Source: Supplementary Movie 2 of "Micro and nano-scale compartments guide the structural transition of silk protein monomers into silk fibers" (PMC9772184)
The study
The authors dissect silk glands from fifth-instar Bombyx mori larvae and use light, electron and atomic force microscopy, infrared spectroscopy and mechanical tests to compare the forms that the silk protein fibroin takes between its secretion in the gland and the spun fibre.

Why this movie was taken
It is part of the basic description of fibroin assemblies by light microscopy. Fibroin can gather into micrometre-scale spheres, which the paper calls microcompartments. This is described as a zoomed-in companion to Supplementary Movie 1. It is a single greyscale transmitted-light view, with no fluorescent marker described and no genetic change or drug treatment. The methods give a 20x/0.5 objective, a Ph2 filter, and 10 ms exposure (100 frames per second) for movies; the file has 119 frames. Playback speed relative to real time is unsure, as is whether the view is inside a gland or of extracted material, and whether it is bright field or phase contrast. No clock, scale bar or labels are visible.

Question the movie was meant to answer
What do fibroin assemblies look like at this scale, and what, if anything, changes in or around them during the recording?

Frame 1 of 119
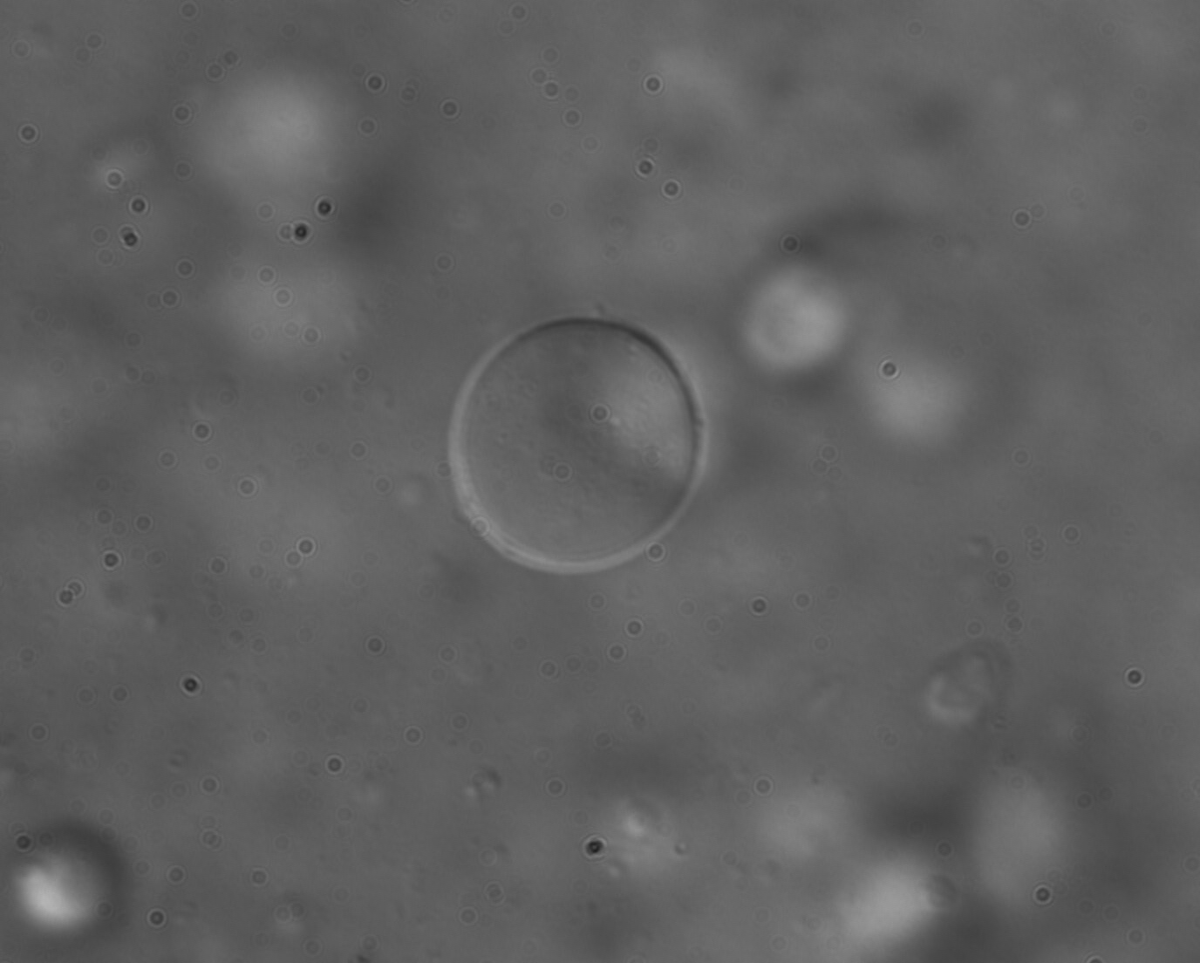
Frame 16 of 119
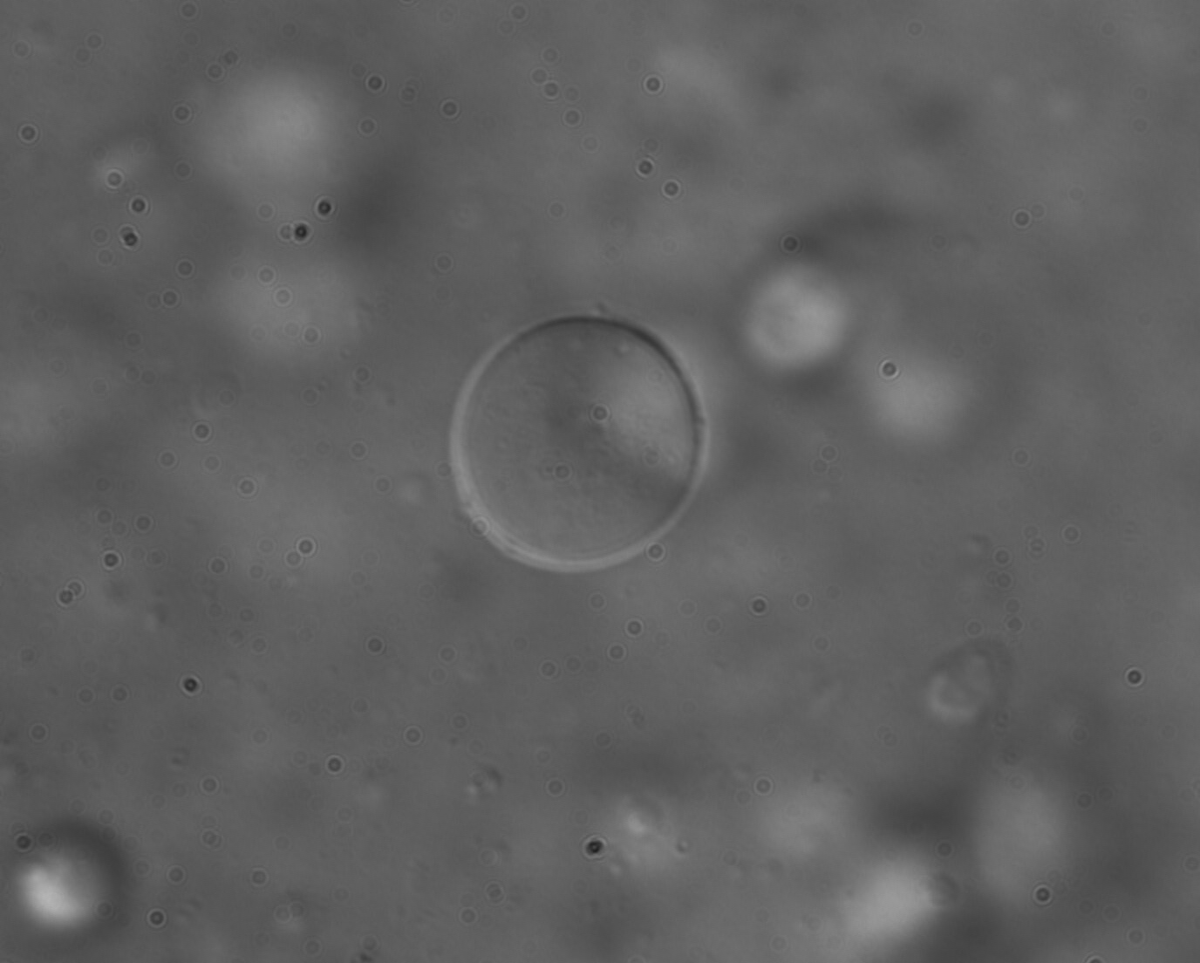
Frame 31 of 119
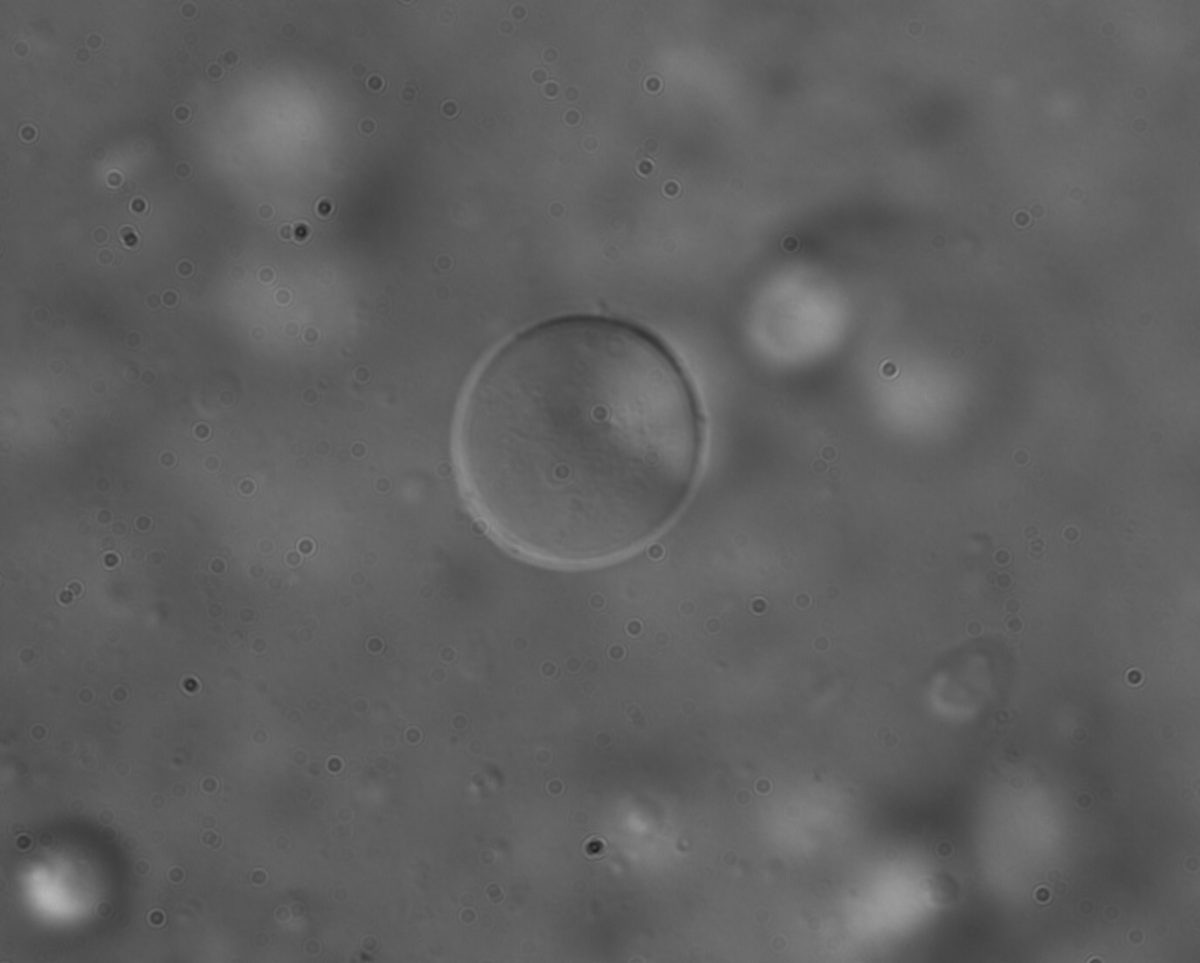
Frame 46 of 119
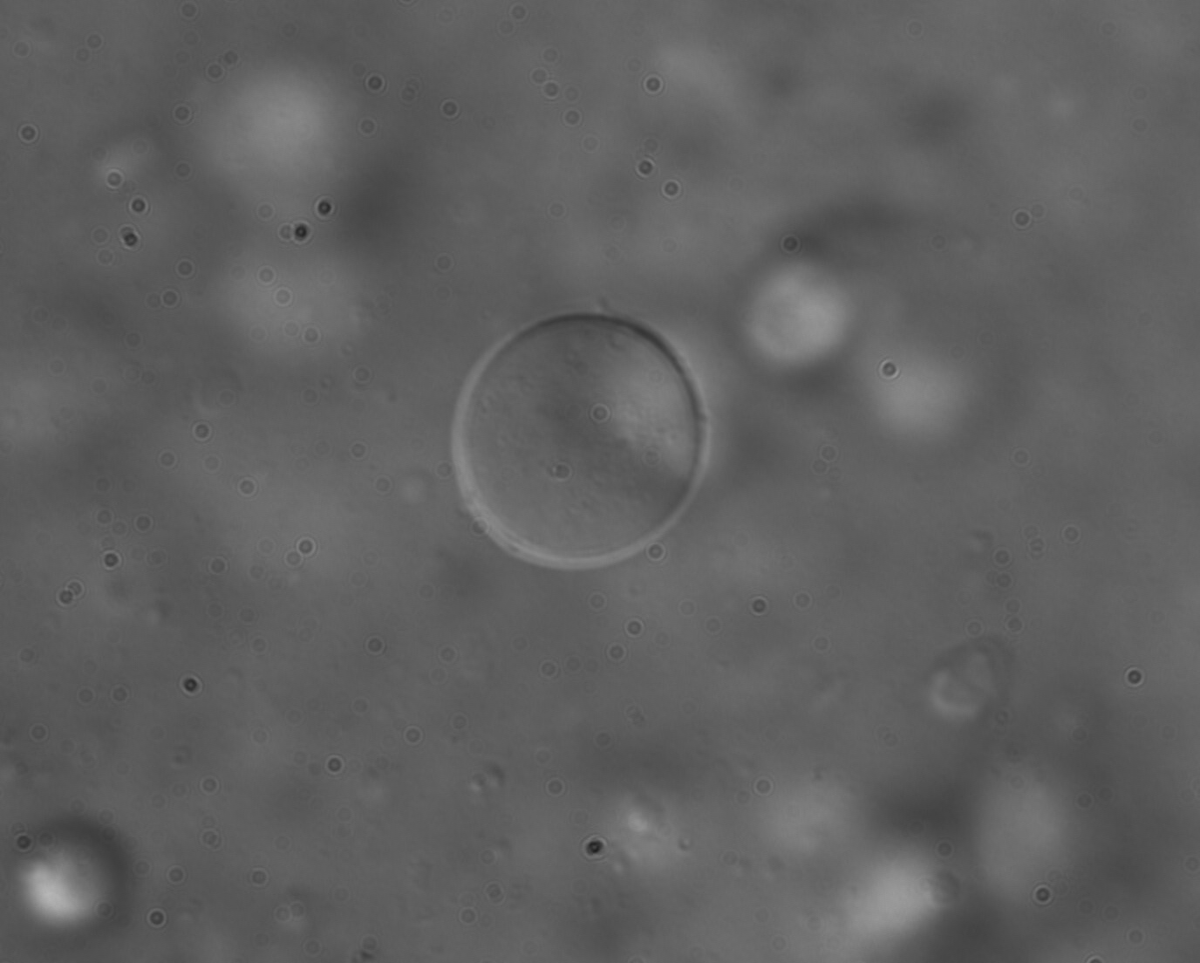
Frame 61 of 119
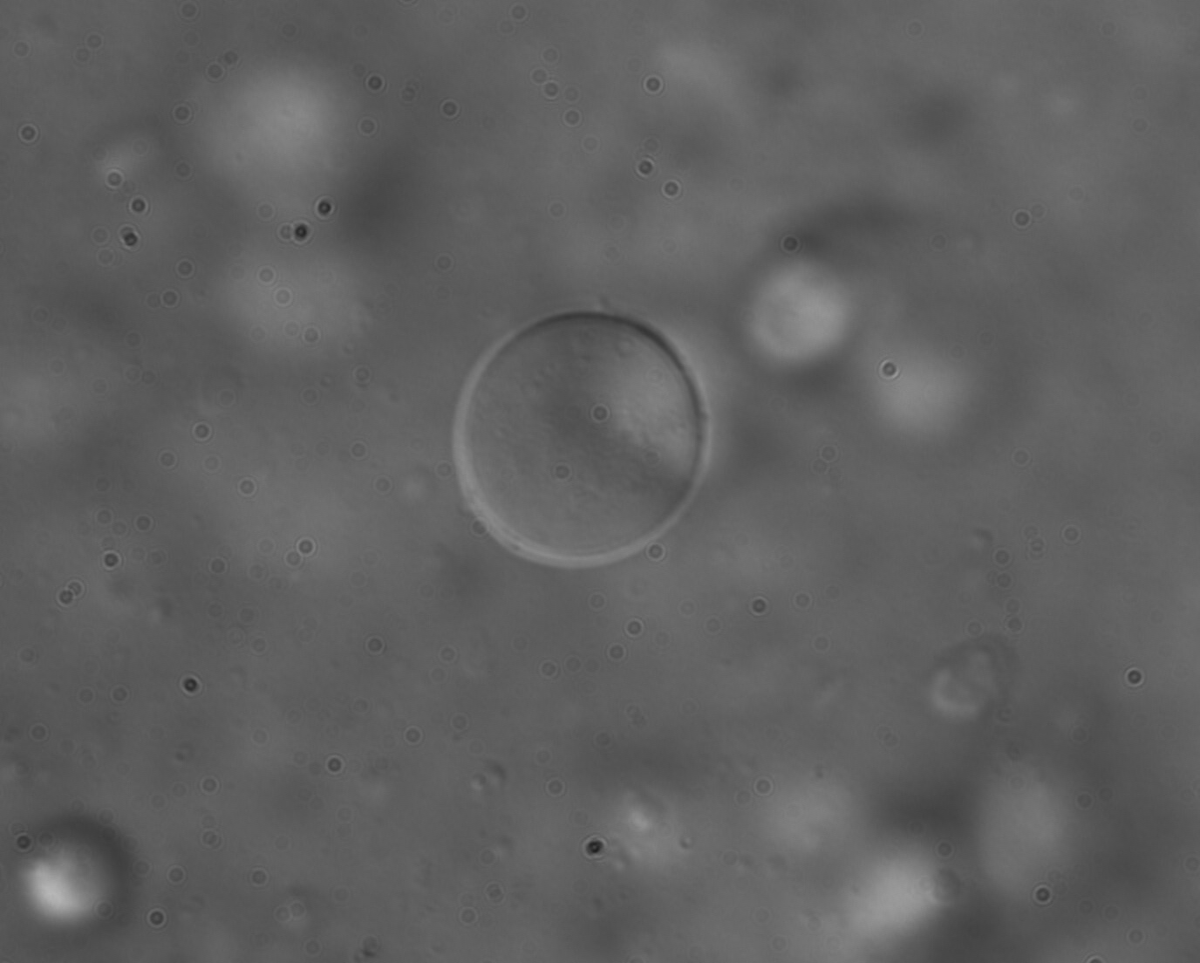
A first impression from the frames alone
The fluid contrast may be inverted: thin, restless contents in a quiet, possibly stiffer surround. Seen: faint specks inside the sphere reshuffle within a few frames. The medium shows almost no comparable shimmer, and its bodies move only with the shared drift. Established: stored silk is about 1,900 Pa·s in one typical sample (PMC5133813), and submicrometre particles would barely move in it. Inference: the sphere could be a watery pocket, or a shell around dilute fluid, set in viscous dope, rather than a protein-rich droplet in buffer. A quiet exterior could also simply lack visible particles, so exterior stiffness is not shown.

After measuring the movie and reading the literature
Silk spheres hold runny fluid in stiff surroundings
In all four silkworm-gland spheres measured, specks inside reshuffle within a few frames while specks of similar apparent size outside keep their pattern and move only with a slow flow, which suggests a runnier fluid inside than out, although viscosity and composition were not measured directly.

Are these spheres dense droplets in thin fluid, or thin fluid in a dense surround? What cannot be tested comes first: the movies contain no sized tracers, no protein map, no verified clock or scale, and no sphere in buffer. Viscosity and composition are therefore inferred.

The first reader feared that the outside held nothing to move. That is wrong. Once fixed sensor dust is removed, the medium is full of in-focus specks with nearly the same apparent width and contrast as those inside.

In Movie 2 the contrast is clear in its one in-focus sphere. The interior pattern loses half its correlation in about two frames, while outside specks keep 95%. After five frames 68 of 250 inside specks are recognisable, against 250 of 250 outside. Interior D is near 3 px2 per frame in four of five bands. The outside gives 0.01 to 0.04, so the ratio is at least about 70 and does not depend on clock or scale. In Movie 1 three of three spheres go the same way: 36%, 42% and 55% matched at lag 5, against 99% outside. The direction thus holds in four of four spheres.

Some results went against a clean reading. Diffusive scaling holds in only two of four spheres; D rises with q in the middle Movie 1 sphere and falls in the small one, so stirring or drift error may contribute there. Over the whole of Movie 2, only 52 of 150 outside specks still matched, against 1 of 28 inside. Region drifts in Movie 2 were uneven, though biased by dust.

My best reading is a thin interior in a highly viscous or gel-like surround. In Movie 1 the outside specks move at smoothly varying speeds, like a slowly shearing material, which argues against specks fixed to a rigid slide. A loose network with thin solvent would still fit. Reported dope viscosity, 1,890 Pa.s, is compatible but not tested here.

The identity of the thin fluid is open. Glands were rinsed in Milli-Q water and placed on a slide, so water uptake or swollen cell blebs could look the same. A later study finds intrinsic fluorescence throughout such spheres, against pure water but not against dilute protein or cells.

The source paper says compartments lower local viscosity. I found no motion measurement in the passages read there or in the nearest paper, PMC10324394. The observation is confirmed; the inverted fluid contrast is partly supported; the watery pocket or shell is not established.

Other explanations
1. Codec noise, flicker or drift residue: about 0.03. The same measure stays near zero in exterior and blank areas. Drift error could still inflate the Movie 1 values. 
2. No tracers outside: rejected, about 0.02. 
3. Outside specks meshed in a loose network, or held at a surface, with thin solvent between: about 0.25. For: pattern kept almost unchanged. Against: smooth long-range shear in Movie 1 argues against a rigid slide. Not excluded: a thin-solvent gel. Region drifts in Movie 2 were uneven (upper-left bodies about 7 px, sphere about 13 px), but that measure was biased by fixed dust, so it supports neither side. 
4. Outside specks truly larger: about 0.05 as the whole explanation; it would need about 70-fold, though a few-fold difference is possible. 
5. Spheres are water-swollen cell blebs, vacuoles or remnants with granules: about 0.35 as an identity, compatible with the contrast. For: gland rinsed in Milli-Q and put on a slide. Against, weakly: later report of intrinsic fluorescence throughout such bodies, which cells could also give. 
6. Active or convective stirring inside: about 0.1. q-squared scaling argues against it in 2 of 4 spheres, but not in the other 2.

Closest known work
Nearest: PMC10324394 (opened in part; Langmuir 2023, builds on this work). Same: native gland spheres in pulp, granulation, uneven Nile Red and uniform intrinsic fluorescence inside. Differs: its rheology and micro-PIV are on reconstituted fibroin in microfluidic droplets; no native inside/outside mobility comparison in the passages read; its text puts native silk at about 20% protein. Left as new: granules inside native spheres move at least about 70 times more freely than similar-looking specks outside (1 sphere quantified, same direction in 4 of 4). 
PMC9772184 (source, opened): lower local viscosity stated, not measured. 
PMC5133813 (opened): bulk dope 1,890 Pa.s at 1/s; no spheres. 
PMC5524934 (opened): artificial silk capsules with core-shell structure, made in oil. 
PMC11599563 (abstract only): hypotonic vacuoles in mammalian cells, a lead for rival 5.

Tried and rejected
Raw region phase correlation was biased by fixed dust, so the per-pixel time median was subtracted; this itself lowers outside correlation at mid-range lags. Single-frame tracking of outside specks had about 1 px localisation noise and many lost or implausible tracks, so 10-frame averages were used as well; the looser figure from a check is kept in the bound. Region-based drift in Movie 1 gave uneven correlations, replaced by own-sphere tracking and short-lag matching. Pixel size from the image spectrum was inconclusive. The sign of refractive-index contrast was not used, since the focus direction is unknown. Synthetic Brownian specks in the exterior were not tried.

